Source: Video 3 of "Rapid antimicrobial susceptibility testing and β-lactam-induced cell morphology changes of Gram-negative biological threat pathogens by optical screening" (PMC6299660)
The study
The authors image Yersinia pestis, Burkholderia pseudomallei and Burkholderia mallei in antibiotic microdilution wells with an automated optical screening instrument (oCelloScope), and compare its susceptibility calls with conventional broth microdilution.

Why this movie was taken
It records one drug-treated well. The cells are wild-type B. mallei NCTC 10260, classed as ceftazidime-susceptible by conventional testing, in Mueller Hinton broth with 16 µg/ml ceftazidime (a β-lactam), twice the susceptibility breakpoint, at 35 °C. Right: the unstained, label-free image of the well. Left: the instrument's plot for well G6 against elapsed time (hh:mm); its normalized SESA value estimates total bacterial surface area from contrast with the background. The time axis runs to about 18 h, although the paper describes 12 h runs for this species, so the match rests on file number and caption. There are 110 frames, about 10 min apart judging by the axis. No scale bar is visible.

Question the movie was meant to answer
What do the bacteria look like over time in this drug concentration, and how does the instrument's value behave alongside?

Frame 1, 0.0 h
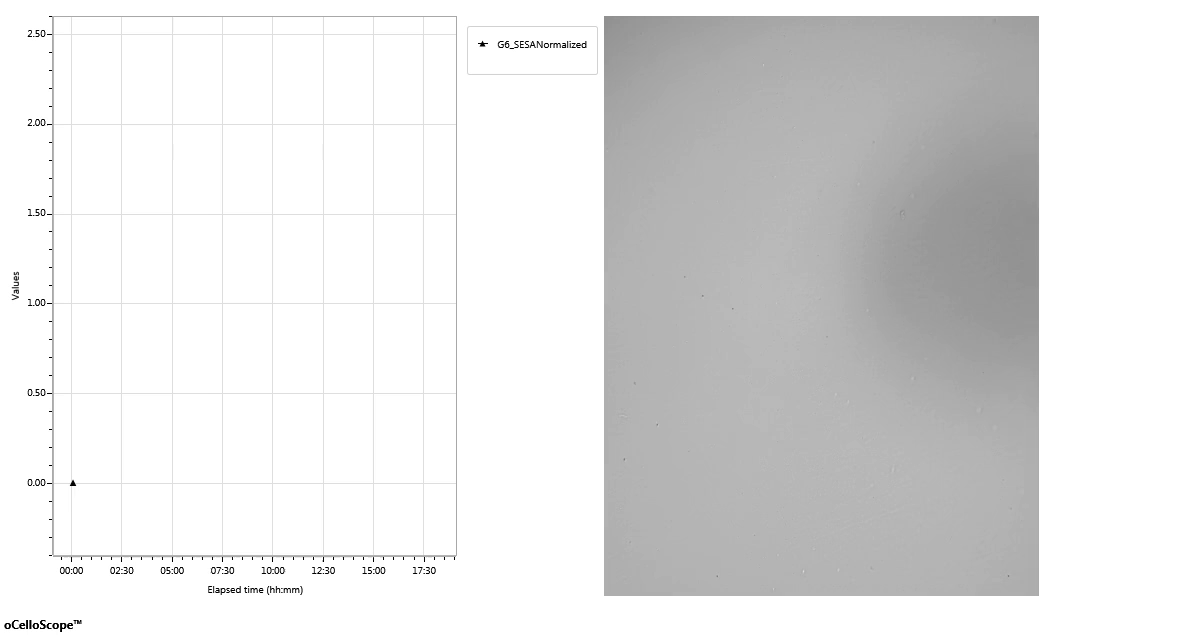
Burkholderia mallei, the agent of glanders, is a small, non-motile, Gram-negative rod that grows slowly. It keeps its shape with a thin peptidoglycan wall between its two membranes. To multiply, each cell inserts new wall along its sides to lengthen, then builds a septum across the middle and splits. Ceftazidime crosses the outer membrane and acylates penicillin-binding proteins. In other Gram-negatives, including the close relative B. pseudomallei, its main target is PBP3, the septum-building transpeptidase. A cell blocked there can go on elongating as an undivided filament until its wall fails, while wider inhibition brings quicker lysis. The experiment therefore tests whether 16 µg/ml stops the gain of biomass or mainly stops division, and whether a surface-area readout can tell those apart, since a longer cell adds area without adding to the cell count.

At the start the population is a sparse inoculum: only scattered, tiny specks lie in otherwise clear broth, some probably single cells or small clusters, though individual shapes are not resolved. No filaments or colonies are visible. Normalized SESA sits at zero, the baseline for later change, not proof that cells are absent. The broad shaded area is smooth and probably uneven illumination, not growth.

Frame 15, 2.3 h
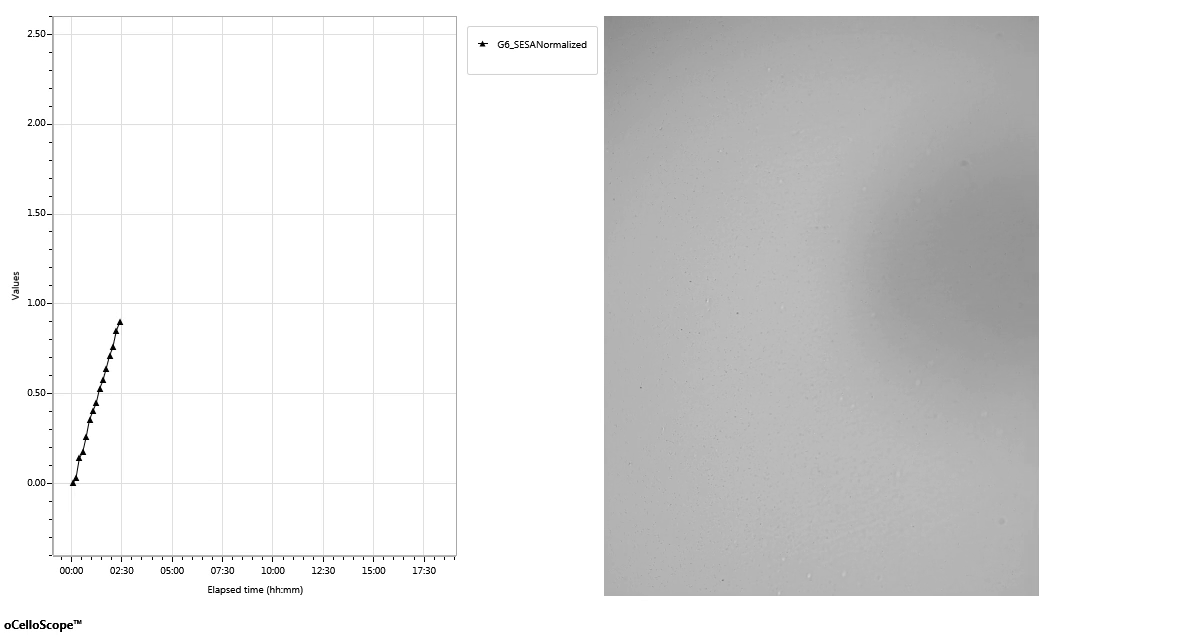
More bacterial surface is becoming visible despite the ceftazidime, but this is not yet evidence of multiplication. Normalized SESA climbs from 0 to about 0.9 with almost no lag and nearly constant slope, while the broth gains a fine scatter of faint specks, somewhat denser toward one end of the field. The specks accumulate faster as time passes, with most of them appearing in the second half of the interval.

That acceleration fits growth better than steady settling. Each cell starts near or below what the optics can show, so a rod that keeps inserting side wall would cross into visibility, as PBP3 acylation blocks its septum but not its elongation. A straight SESA line can hide this: if the value is logarithmic, it means proportional gain, not constant arrival. These non-motile cells are slightly denser than broth, so some settling probably adds to the count, and division before the drug takes full effect is also possible. The specks are still dots too small to show length, so filamentation remains a guess. The steady rise gives no sign of net loss by lysis so far.

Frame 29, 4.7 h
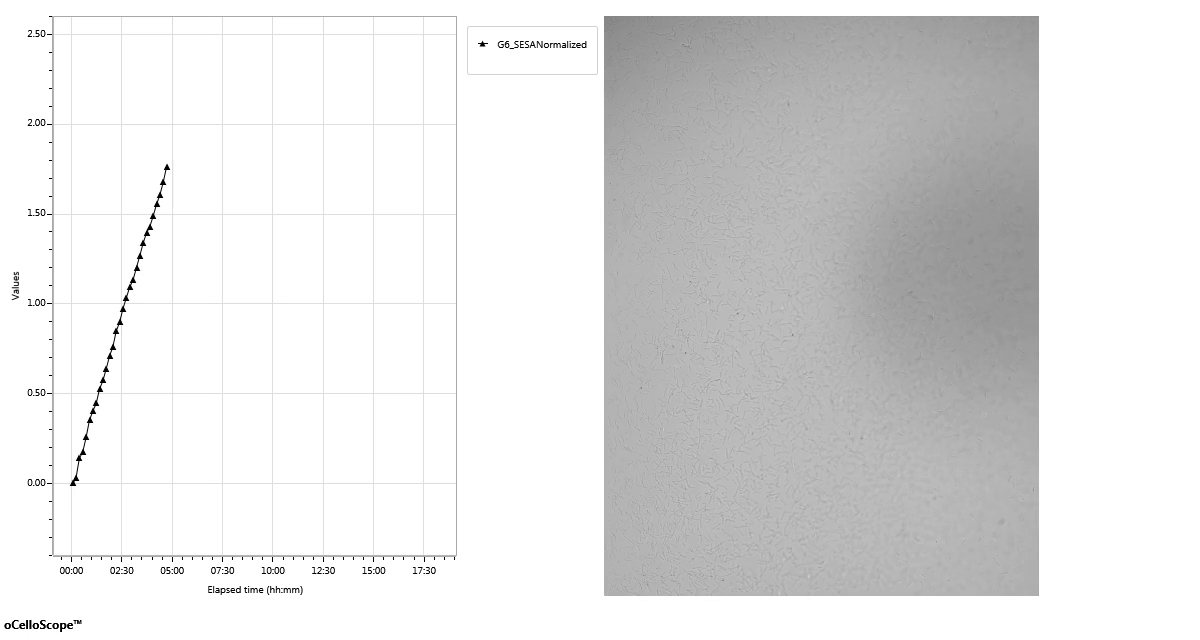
The ceftazidime-treated cells are elongating into short filaments, and now across the whole field. The dots became short rods by about 3.2 h, and by 4.7 h many are slender, sometimes bent filaments whose two ends can be seen where focus is best. The longer ones are roughly three times the length seen at 2.3 h. From 3.5 h the number of separate marks rises by less than half while their summed length doubles, so most of the new area comes from longer cells, not more of them. In the study's drug-free well of the same strain, cells are still short grains at this age.

This is what is expected if acylated PBP3 fails to build septa while side-wall synthesis continues. Septa are not resolved, so unseparated chains remain possible, and some early division or settling probably contributed to the count before 3.5 h.

Normalized SESA doubles from 0.9 to about 1.76 on an unbroken slope. Visible area rises at least fourfold over the same time, so the value behaves roughly like a logarithm and the straight line means near-exponential gain. Any lysis is being outpaced, so more than four hours of drug at twice the breakpoint has not stopped growth in area. That does not by itself show resistance.

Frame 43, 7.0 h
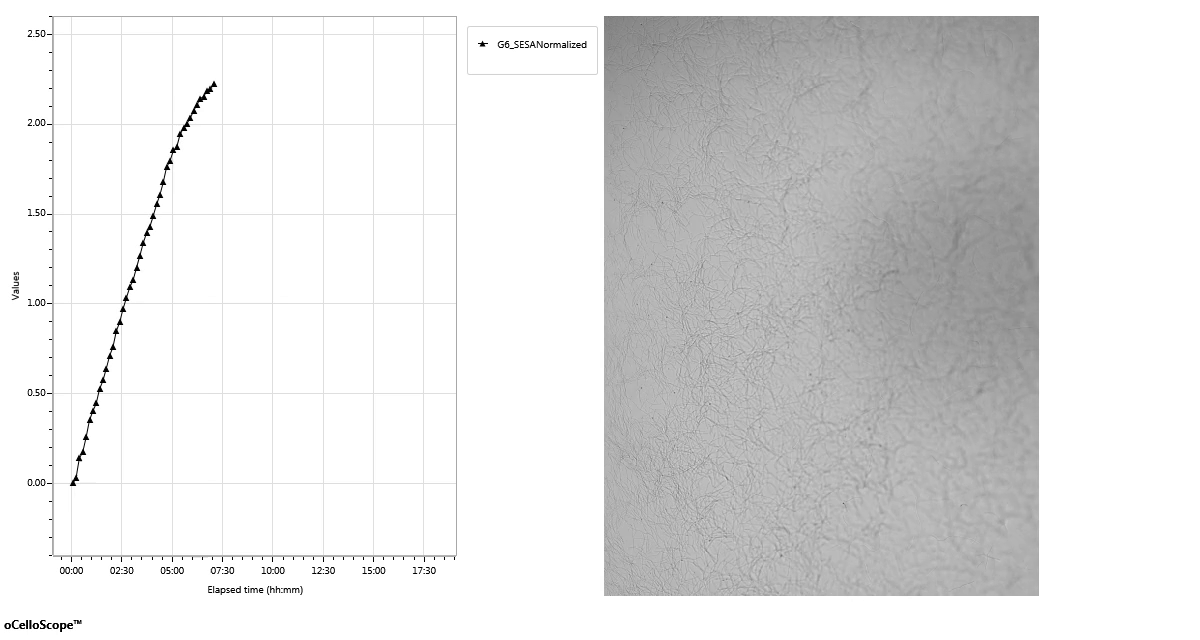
The ceftazidime-treated cells keep lengthening, and the separate short filaments of the last note have joined into a mesh. By about 5.8 h they cover the field as long, crossing threads, and by 7 h they overlap everywhere, with the first coarse strands forming among them. This strongly supports continued side-wall growth with blocked septation, as expected if ceftazidime acylates PBP3 while the elongation machinery keeps working. Internal septa are not resolved, so chains of unseparated cells remain possible, and the coarser strands are probably several filaments entangled or bundled.

Normalized SESA rises more slowly as the mesh closes, from 1.76 to about 2.22, its slope falling from roughly 0.36 per hour to about 0.15 after 5.8 h. Visible area still about doubles in this interval, so on a roughly logarithmic scale the filaments are gaining surface, but at a falling proportional rate. Overlapping filaments could hide added area, or elongation could be slowing under wall stress. Some lysis may also offset growth, but no bursting or thinning of the network is visible. So far, the readout registers biomass gain in cells that are probably failing to divide.

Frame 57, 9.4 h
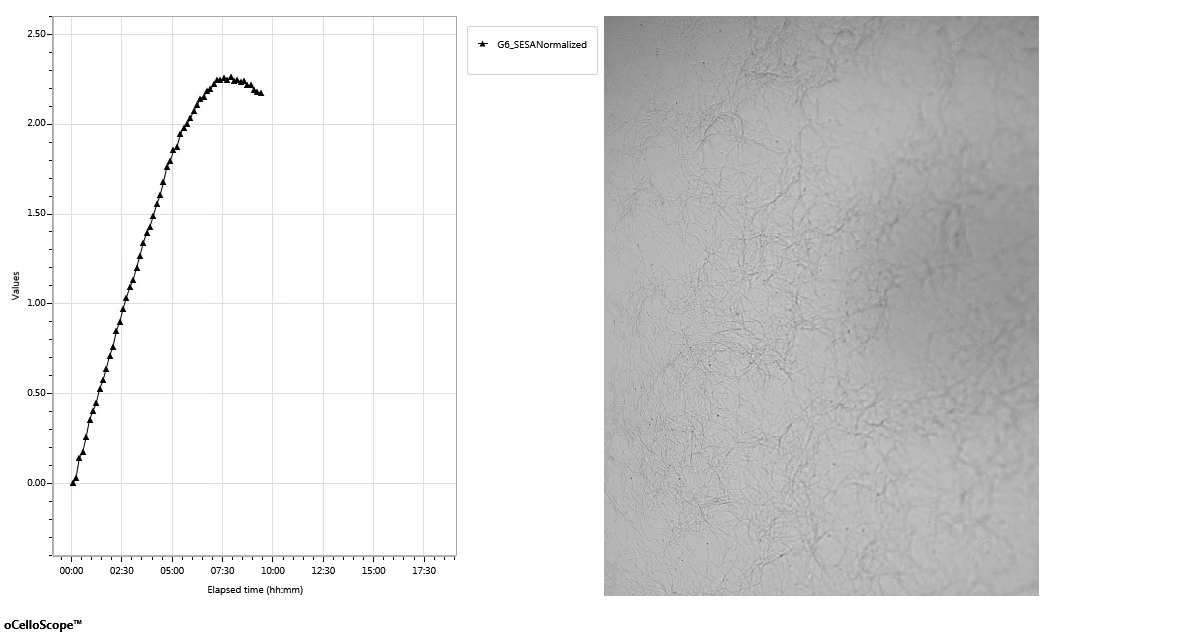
The filament population has stopped gaining visible area and begun to lose it. Normalized SESA levels off near 2.25 from about 7.3 h, holds until about 8.2 h, then slips to roughly 2.17 by 9.4 h, a small but sustained fall that matches a loss of about 5% of visible area. Over the same hours the fairly even mesh gathers into coarser, tangled strands with clearer gaps between them, while lone threads in the open patches grow only slightly fainter.

Two processes could produce this. Intact filaments may be bundling, so that overlap hides their surface. These non-motile cells cannot swim together, so contact during growth or the drift visible between frames, perhaps helped by sticky DNA from lysed cells, would have to gather them. Alternatively, filaments may be failing: with PBP3 blocked, β-lactam-treated Gram-negatives often bulge at attempted division sites and lyse as hydrolases keep cutting the wall, and emptied cells lose contrast. The gathering is the clearer change so far, and no bulge or burst is resolved. Net growth appears to have ended, though the fall does not show how many cells remain viable.

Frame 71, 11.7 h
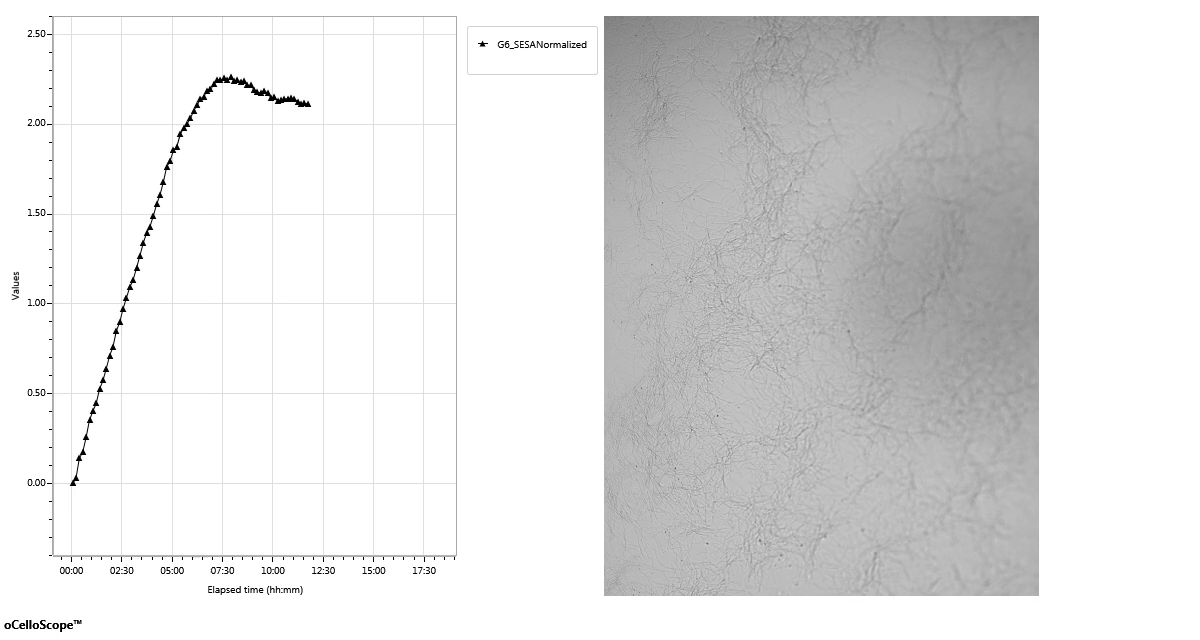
The filament population stays near its maximum area, with neither regrowth nor rapid collapse. Normalized SESA eases from about 2.17 to 2.11, more slowly than before: it reaches about 2.13 near 10.2 h, holds until about 11 h, then slips slightly. Meanwhile the threads draw further into branching tangles, leaving wider clear patches between them, yet remain plainly visible.

Entanglement continues to explain part of the lost area: long, non-motile filaments that touch can stay snagged, and slow drift in the broth would gather them into flocs where overlap hides surface. It does not explain everything, because lone threads in the open patches also become about 7% fainter, while the total visible thread length falls only by a few per cent. Filaments thus seem to stay in place while losing contrast, as leaky or dying cells would when cytoplasm escapes from an intact wall. Drift out of the plane of focus could dim them too.

The persisting threads argue against wholesale disintegration. In susceptible *B. pseudomallei* under ceftazidime, some strains lyse from about 8 h and others stay filamentous [PMC7364477]; this population so far resembles the second kind. Elongation has probably stalled, but high residual area does not mean the cells are viable or dividing.

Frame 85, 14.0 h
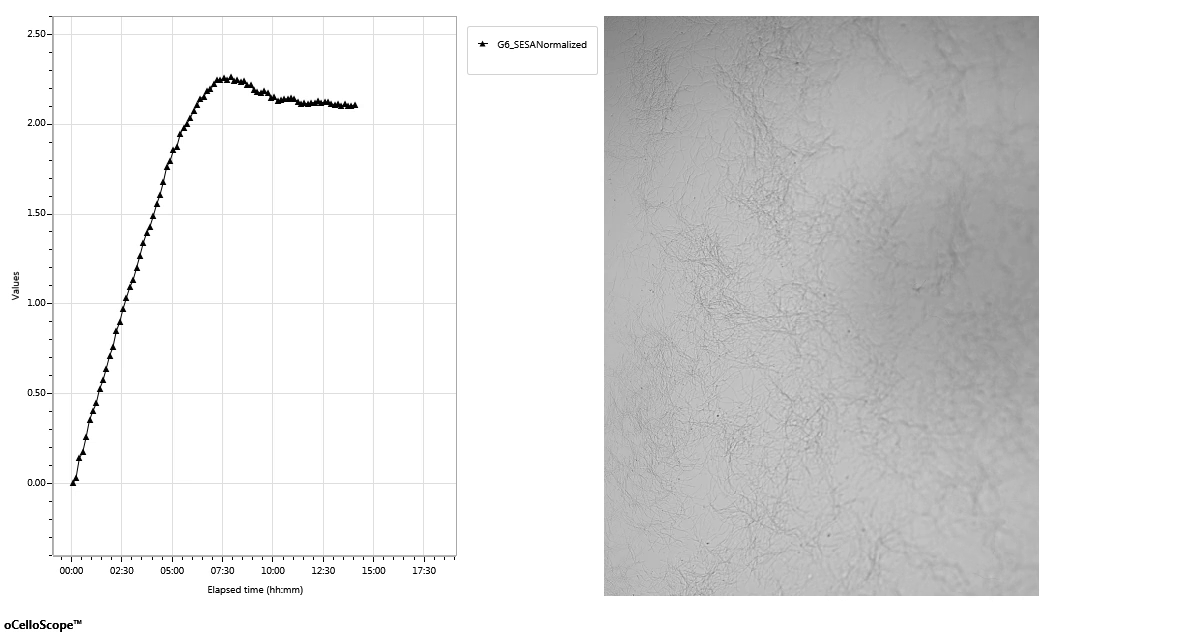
The filament population has settled into a steady state with no net gain or loss of visible area. Normalized SESA stays between about 2.10 and 2.12, so the decline since the peak has nearly stopped. The threads remain long and tangled. The tangles still shift and regroup, but more slowly than around the peak, consistent with passive drift of a network whose snagged, non-motile filaments restrain one another.

The gathering and the fading pause along with the area: the tangles grow no coarser overall than at 11.7 h, and lone threads keep their contrast. The readout can therefore hold while the network moves, provided the filaments neither bundle further nor dim. Because both pause together, this interval cannot tell whether bundling or loss of cell contents caused the earlier fall.

Continued elongation has probably ceased, though slow growth balanced by loss would give the same plateau. No renewed rise or spread of short rods appears, so there is no sign of a resistant subpopulation growing out, or of filaments resuming division as the drug decays. The persisting walls keep SESA high, but whether they enclose living cells cannot be told without a viability test.

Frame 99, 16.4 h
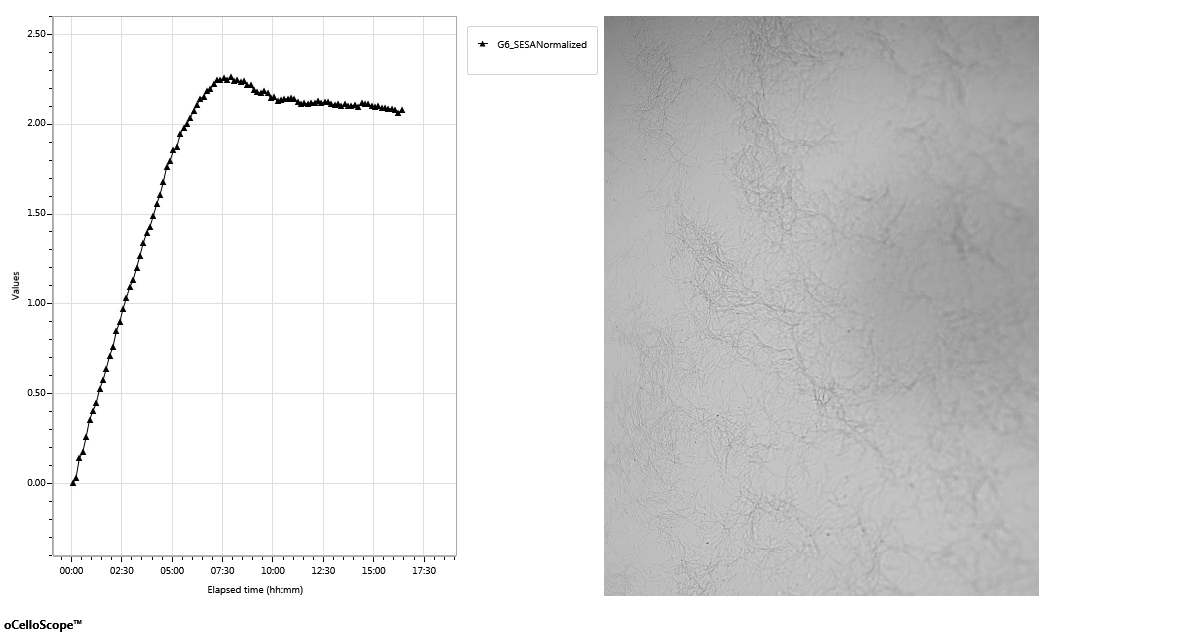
The filament population is slowly losing visible area again, so the steady state I described at 14.0 h was only a pause. After a brief hold near 2.11, normalized SESA drifts down from about 14.5 h to roughly 2.07. The fall is small, but it continues over many readings and exceeds the scatter between neighbours.

Gathering and fading both resume with it. The tangles shift and partly draw into longer strands beside clearer broth, so overlap again hides some surface. Lone threads in the open patches also become about 8% fainter, which bundling does not predict. Gradual death would: filaments with damaged walls may leak cytoplasm and lose contrast while their sacculi and tangles stay in place. Drift out of the imaged layer could also dim them. No burst or widespread fragmentation is resolved, which argues against sudden mass lysis.

Either way, there is still no sign of outgrowth. Ceftazidime appears to have ended net biomass gain hours ago without clearing the bodies already built, so SESA remains close to its peak.

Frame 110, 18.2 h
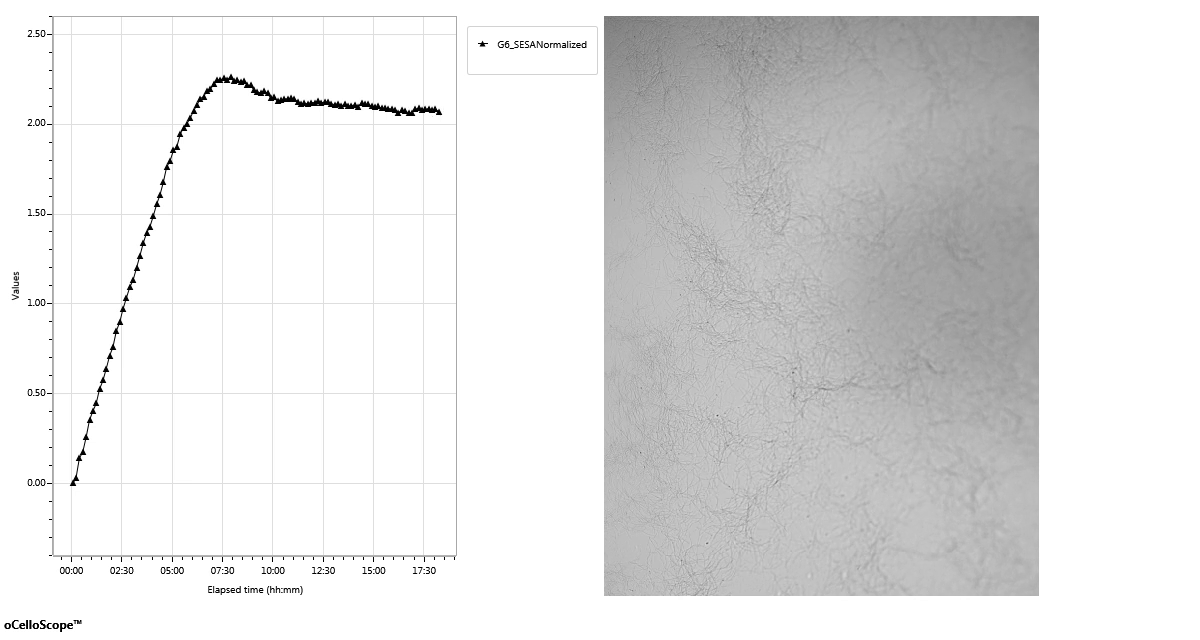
The filament population ends the recording without clear further loss or any regrowth. Normalized SESA stays between about 2.06 and 2.09, and its slight step up near 17 h is about the size of the scatter, so the slow decline I described at 16.4 h did not continue. The same large tangles persist for nearly two hours, loosening and shifting while some threads draw into new strands. Passive drift of snagged filaments explains this without growth.

These threads show what the inhibited cells left behind: ceftazidime probably blocked septation through PBP3 while side-wall synthesis built long bodies for about seven hours, and most of that visible material is still present. SESA therefore rose strongly in a strain classed as susceptible, because it measures surface, not division or survival; in the study's drug-free well it rose no higher. The curve alone could be mistaken for resistant growth. The filaments show that the drug acts on the cells, but not by themselves that the strain is susceptible, since a resistant *B. pseudomallei* also filaments early under ceftazidime before returning to short rods [PMC7364477]. No such return is seen here. Whether any cell could recover once the drug is removed would need plating or a viability stain.

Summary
*Burkholderia mallei* multiplies by inserting side wall and then building a septum. Ceftazidime probably acylates PBP3, so septation fails while elongation continues. Sparse specks at 0 h became short rods by about 3.2 h and a field of slender filaments by 4.7 h, as normalized SESA rose from 0 to about 1.76. From 3.5 h most new area came from longer cells, not more of them; settling and perhaps early division added to the count before that. The filaments formed a crossing mesh by about 5.8 h, while the rise slowed. Visible area peaked near 2.25 at about 7.3–8.2 h, then slipped to 2.17 by 9.4 h and about 2.11 by 11.7 h. It stayed almost level to 14 h and ended near 2.07 at 18.2 h. During the decline the threads gathered into shifting tangles, probably by contact and passive drift, and lone threads became fainter. Both overlap and slow loss of cell contents could explain the lost area, but no bursting was resolved. No regrowth or spread of short rods appeared. The filaments outlasted net growth by about ten hours.

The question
The movie answers this largely. It clearly shows the population's form: scattered specks at 0 h, short filaments at 4.7 h, a mesh by 5.8 h, and entangled threads from 9.4 h to the end. SESA rises steeply to a peak near 7.3–8.2 h, falls slightly and stays high, so surface area accumulates in a strain classed as susceptible. The filaments, visible from about 3–5 h, show that this signal reflects elongation more than normal multiplication. In the study's drug-free movie of the same strain, the cells stay short and fill the well until it darkens, yet SESA reaches only about 2.0, so the value does not separate the two outcomes while cell shape does. In *E. coli* too, this algorithm cannot tell filamentation from normal growth [PMC4632676]. Septa, PBP3 binding and viability are not visible, and filaments alone do not establish a susceptible call, since a resistant *B. pseudomallei* also filaments early under ceftazidime [PMC7364477].

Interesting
1. Area gain stops at about 7–8 h although threads persist. Elongation may be halted by accumulated wall damage, nutrient limits or loss of energy; overlap may also hide continued growth. The plateau is certain, its cause is not. Fluorescent D-amino acid pulses and single-filament length tracking would test it.

2. Filaments remain visible for about ten hours after the peak. They may be tolerant living cells or dead cells with intact walls. I am confident of persistence, but not of viability. SESA follows the logarithm of visible area more closely than the area itself, so its small fall corresponds to roughly a sixth of the area, and lone threads lose about 15% of their contrast. Membrane-integrity staining and plating after drug removal would distinguish leaking filaments from living ones.

3. The fairly even mesh becomes coarse, shifting tangles, although this species is non-motile. Coarsening, fading and area loss advance and pause nearly together, so their separate effects cannot be told apart here. Drift and snagging probably suffice for the gathering, but released DNA or surface polysaccharide could bind filaments. I am fairly sure of the regrouping and unsure of any glue. DNase treatment, capsule mutants and faster imaging would test it.

